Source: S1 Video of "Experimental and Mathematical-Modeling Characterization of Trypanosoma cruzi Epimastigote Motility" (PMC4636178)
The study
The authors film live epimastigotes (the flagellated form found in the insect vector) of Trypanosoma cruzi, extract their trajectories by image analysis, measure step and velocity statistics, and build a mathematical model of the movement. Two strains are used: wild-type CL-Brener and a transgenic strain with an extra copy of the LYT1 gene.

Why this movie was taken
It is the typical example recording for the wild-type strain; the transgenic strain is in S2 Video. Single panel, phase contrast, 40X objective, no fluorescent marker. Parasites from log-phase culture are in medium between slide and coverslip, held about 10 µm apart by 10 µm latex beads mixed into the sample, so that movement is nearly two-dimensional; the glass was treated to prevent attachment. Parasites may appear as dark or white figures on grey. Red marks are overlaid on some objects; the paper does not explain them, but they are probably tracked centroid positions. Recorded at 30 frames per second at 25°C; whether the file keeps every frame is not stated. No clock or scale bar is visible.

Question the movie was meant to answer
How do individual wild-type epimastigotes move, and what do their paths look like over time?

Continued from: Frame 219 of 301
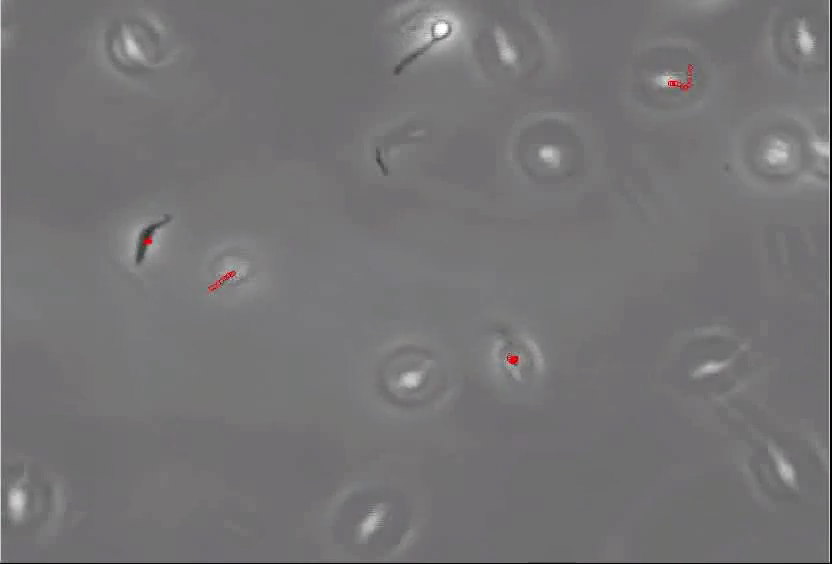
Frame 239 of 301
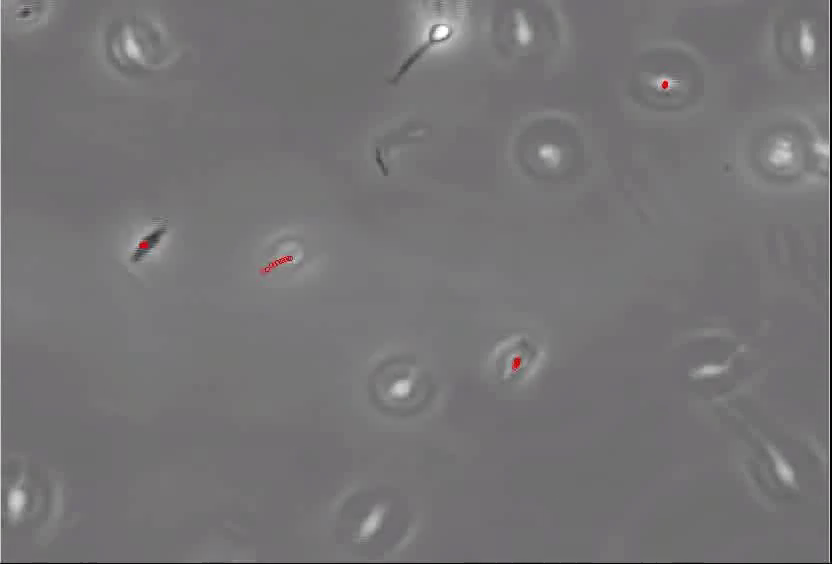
The central parasite and the left-edge runner show how similar activity can give different dispersal. The central cell makes another loop, going out in a burst, turning, then coming back on a shifted track. It covers roughly as much path as the runner but ends only about a quarter as far from its start. The runner's heading bends from oblique to flat and back to oblique without a pause, so its small turns nearly cancel. The central cell's turns probably reflect stronger switching or asymmetry in an unresolved beat.

The upper-right cell's run has ended: its mark trail collapses to a point. The far-left cell hooks its flagellum, curls its body, then straightens abruptly into an oblique pose with almost no travel, so its flagellum is active without giving net thrust. The formerly fast epimastigote also stays put but swings past upright to the opposite tilt.

The cell beside the dark-outlined parasite pivots, then moves off, so their closeness did not become lasting attachment. Another parasite is entering at the upper-left corner.

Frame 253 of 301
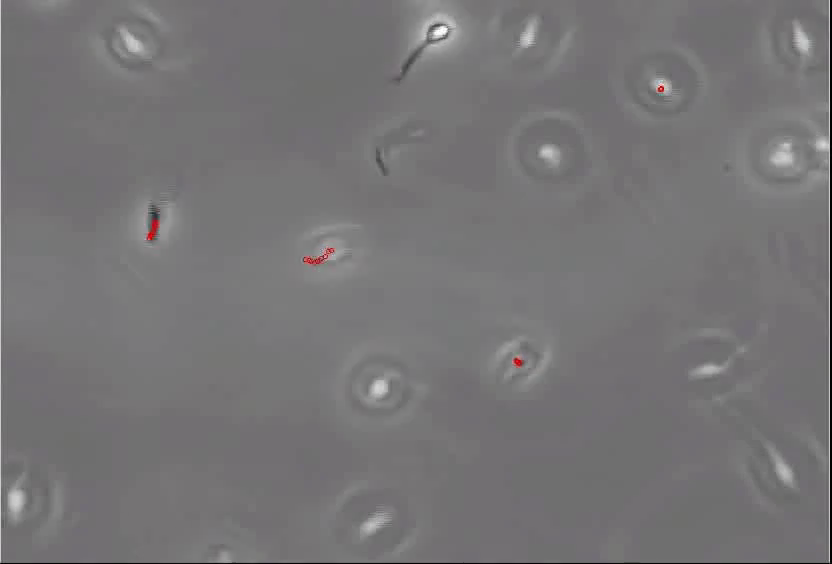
The far-left epimastigote finally turns its flagellar activity into a run. Its body first swings from oblique to nearly upright with little travel, then advances along that axis while its mark trail grows from a point to a streak. A faint, striped projection at the leading end is probably the beating flagellum, so this too looks flagellum-first. After its curling and straightening in place, the change probably reflects a more regular propulsive beat, not merely a return to the focal plane.

The left-edge runner keeps its pace, covering more ground than this new run as its path flattens, dips slightly and then climbs. The central cell makes another burst away from the stalled, formerly fast parasite, then slows and edges back, becoming more compact. The upper-right cell stays stalled and rounds up, probably tipping end-on.

The dark-outlined parasite's neighbour pivots, briefly blurring. The upper-left newcomer disappears from view, so it only skirted the field's edge, while another parasite appears at the lower edge.

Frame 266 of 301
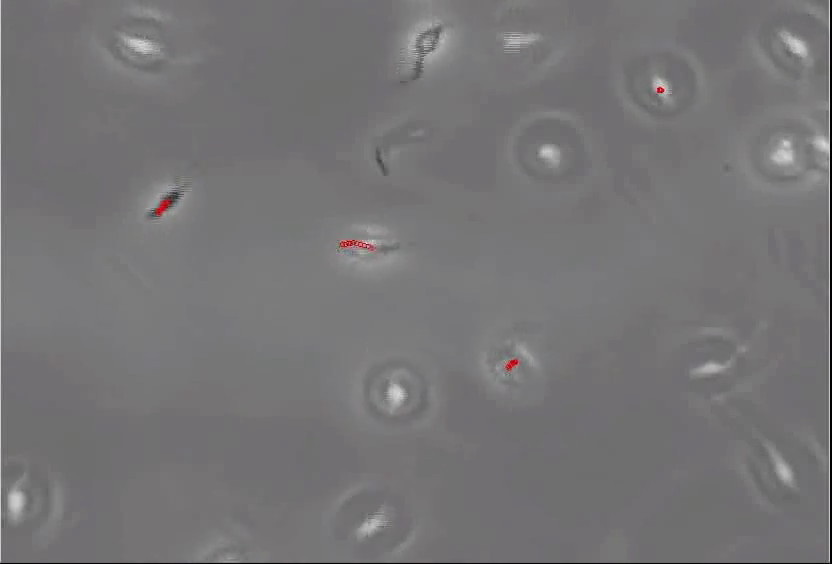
The left-edge runner now shows what drives it: a thin, dark flagellum projects from its leading end, so it too swims flagellum-first. Its path bends from a climb to nearly flat and then slightly downward with no pause, as expected if mild asymmetry steers the cell without costing it thrust. The far-left epimastigote sustains its new run at a slower pace, a faint striped projection still leading. Its body leans progressively from nearly upright and swings sharply at the end, so this run also curves.

The central cell changes style, replacing bursts and loops with a slow creep toward the formerly fast parasite. That parasite rotates and then edges slightly toward it, its short mark trail reappearing. These opposite movements again argue against drift, but the shift is too small to call a resumed run.

The dark-outlined parasite bends its tail back and forth without travelling, while its neighbour swings from upright to flat: both are active without dispersing.

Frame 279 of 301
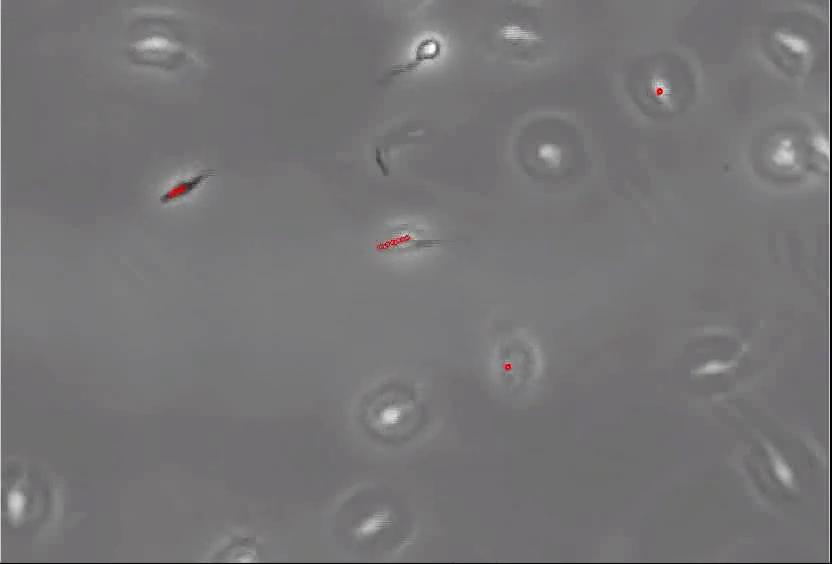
The left-edge runner turns at some cost in speed: it slows to a little over half its pace for a fraction of a second, its trail marks crowding together as its slight descent ends, then accelerates along a gentle climb. A briefly less symmetric beat probably rotated the cell before thrust recovered. It never stops, and the turn is shallow, so it stays far from the near-stall that accompanied the fast cell's sharp turn.

The far-left epimastigote keeps creeping forward at a little over half the runner's pace. When its body steepens, its flagellum lies flatter; the two later align, again as expected if torques balance.

The central cell's slow creep turns back into a loop: it drifts toward the stalled, formerly fast parasite, reverses sideways and speeds away. The stalled cell barely travels, though its upright body and thin projection remain visible until they fade, perhaps by moving out of focus.

The dark-outlined parasite becomes a bright, compact body with its tail still projecting. This supports the view that the initial bright round object was the same cell, tipped or curled.

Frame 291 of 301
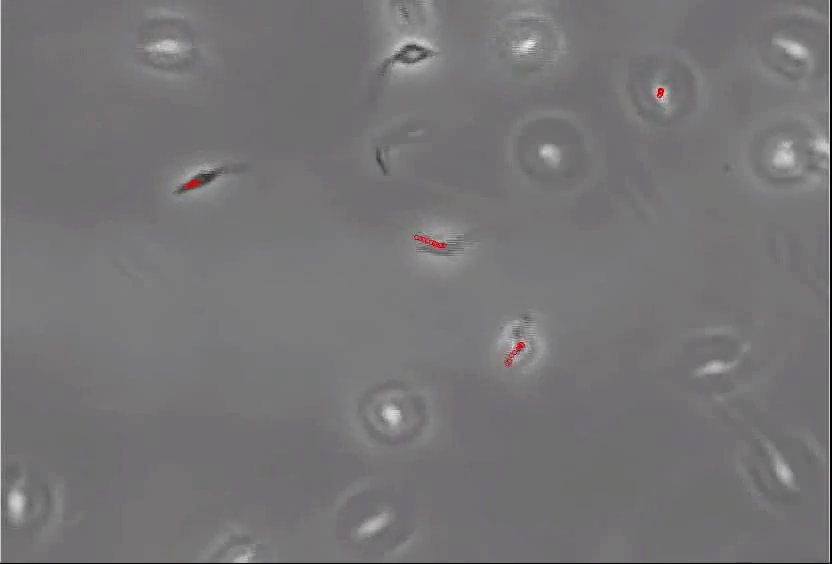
The formerly fast epimastigote resumes a run after its long stall. Its body first stays put while its blurred projection shifts and sharpens. Then the cell advances toward that side, its mark trail growing from a point to a streak as a dark flagellum comes into focus ahead of it. The sharpening suggests that it tipped back toward the focal plane, but the displacement shows real thrust as well. Its long stop was therefore a reversible pause, not loss of motility.

The left-edge runner keeps its pace as its path rolls over from a climb into a gentle descent, its flagellum sweeping to either side before briefly straightening. The far-left epimastigote still creeps flagellum-first at under half that speed, its body steepening and then flattening.

The central cell drifts away from the restarting parasite and returns almost to its starting point, again active without net gain. The dark-outlined parasite changes from bright and compact back to elongated, further support that both appearances belong to one cell changing pose.

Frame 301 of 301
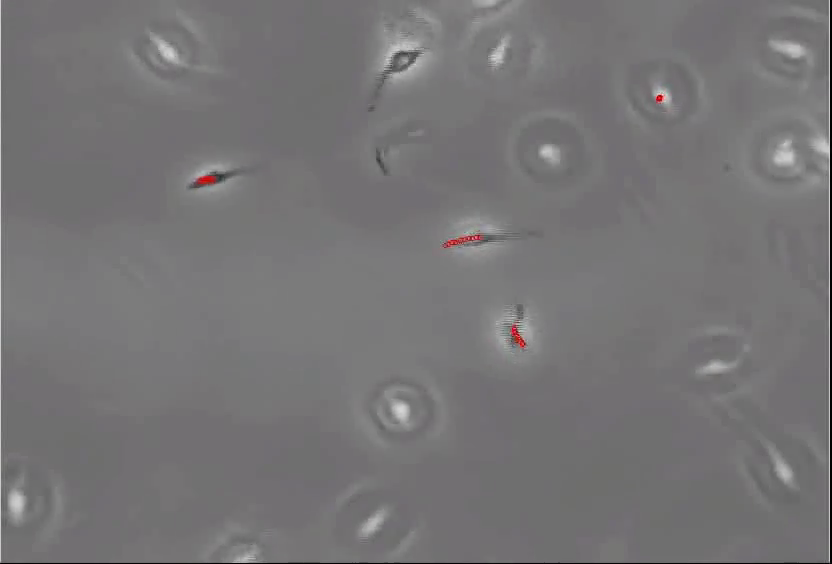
The restarted, formerly fast epimastigote does not simply resume its earlier run: it goes through run, pause and turn, then moves off again. Its mark trail collapses while the body becomes bright and compact, probably as it tips in depth. A dark flagellum then sharpens on a new side, and the cell advances toward it.

The left-edge runner turns without stopping. Its descent bottoms out into a gentle climb as its flagellum bends, then straightens into a long process ahead of the body, as expected if brief asymmetry steers it before the bends balance again. The far-left cell still creeps flagellum-first at about a third of that pace.

The dark-outlined parasite, long seen flexing in place, shifts slightly toward its extended tail at the end, too briefly to call a run. The upper-left cell pivots and reveals a faint projection, probably its flagellum.

Across the movie, wild-type cells mix curved runs, reversible pauses and in-place turning, so dispersal depends on how flagellar activity is organised as well as its presence.

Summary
*T. cruzi* epimastigotes propel themselves with one flagellum. Wherever it was resolved during a run, it led the body, as expected if tip-to-base waves pull the cell, the direction reported for this species (PMC8777028). Times assume the file keeps every frame (about 10 s in total).

The first swimmer advanced from the start along a nearly straight path, at about half the pace of the two faster cells and with only brief slowings, until its track jumped to a neighbour at about 6.5 s. A faster cell entered by 2.8 s, ran evenly, turned nearly in place at 5.4-5.9 s, stalled by 6.8 s and restarted at 9.3-9.7 s. The left-edge runner, visible from 4.4 s, crossed about half the field along a gently bending path, slowing once at about 9 s. The far-left cell alternated runs, creeping and stalls, curling in place by 8 s before running again. The central cell barely moved until about 5 s, then mostly looped. Other cells pivoted or stayed still. Beat symmetry probably sets these modes, but the wave direction was never resolved.

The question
The movie answers this partly. Individual wild-type cells combine flagellum-first runs, gradual or sharp turns, reversible pauses and local loops. Runs are straight although the body rocks: about seven visible swings per second in the first swimmer and about 12 in the fast cell, the latter near the limit of 30 frames per second, so true rates may be higher. A run can break for a turn in place (163-177), stall (203) and restart (291). The left-edge runner's net displacement is about 97% of its path (146-301), but the central cell's is only about 16% (203-239), so activity and dispersal are separable. The marks show only recent positions, one track switches cells (about 196), and movement in depth is hidden. Ten seconds and few tracked cells cannot give strain-wide step or velocity statistics, and there is no scale bar.

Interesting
1. The stalls of the far-left and fast cells coincided with compact or fading bodies (frames 143-163, 187-203). These cells may tip end-on or swim in depth, making some pauses projection effects. I am moderately confident, although the far-left cell also stayed put when clearly in focus (219-239). Fast three-dimensional or holographic tracking would separate the two.

2. The dark-outlined parasite flexed its tail, probably its flagellum, for most of the movie almost without travelling, changing between compact and elongated. It could be tethered, dividing, changing form, or beating ineffectively. Epimastigotes can hold a surface by thin membrane nanotubes and spring back when flow stops (PMC10032539), so gentle flow would test tethering. A thin strand doubles back from the end of the tail in frames 85-115, either a folded tip or a second flagellum. Flagellar and DNA labels would show whether it is dividing or changing form.

3. The central cell was nearly still for about 5 s, then began bursts and loops as the fast cell approached. It may have been released from the glass, switched its beat spontaneously, or responded to flow from the swimmer. Confidence in any link is low, because the gap was wide and this is one event. Comparing onset times with neighbour distance in many cells, and in very sparse samples, would test it.

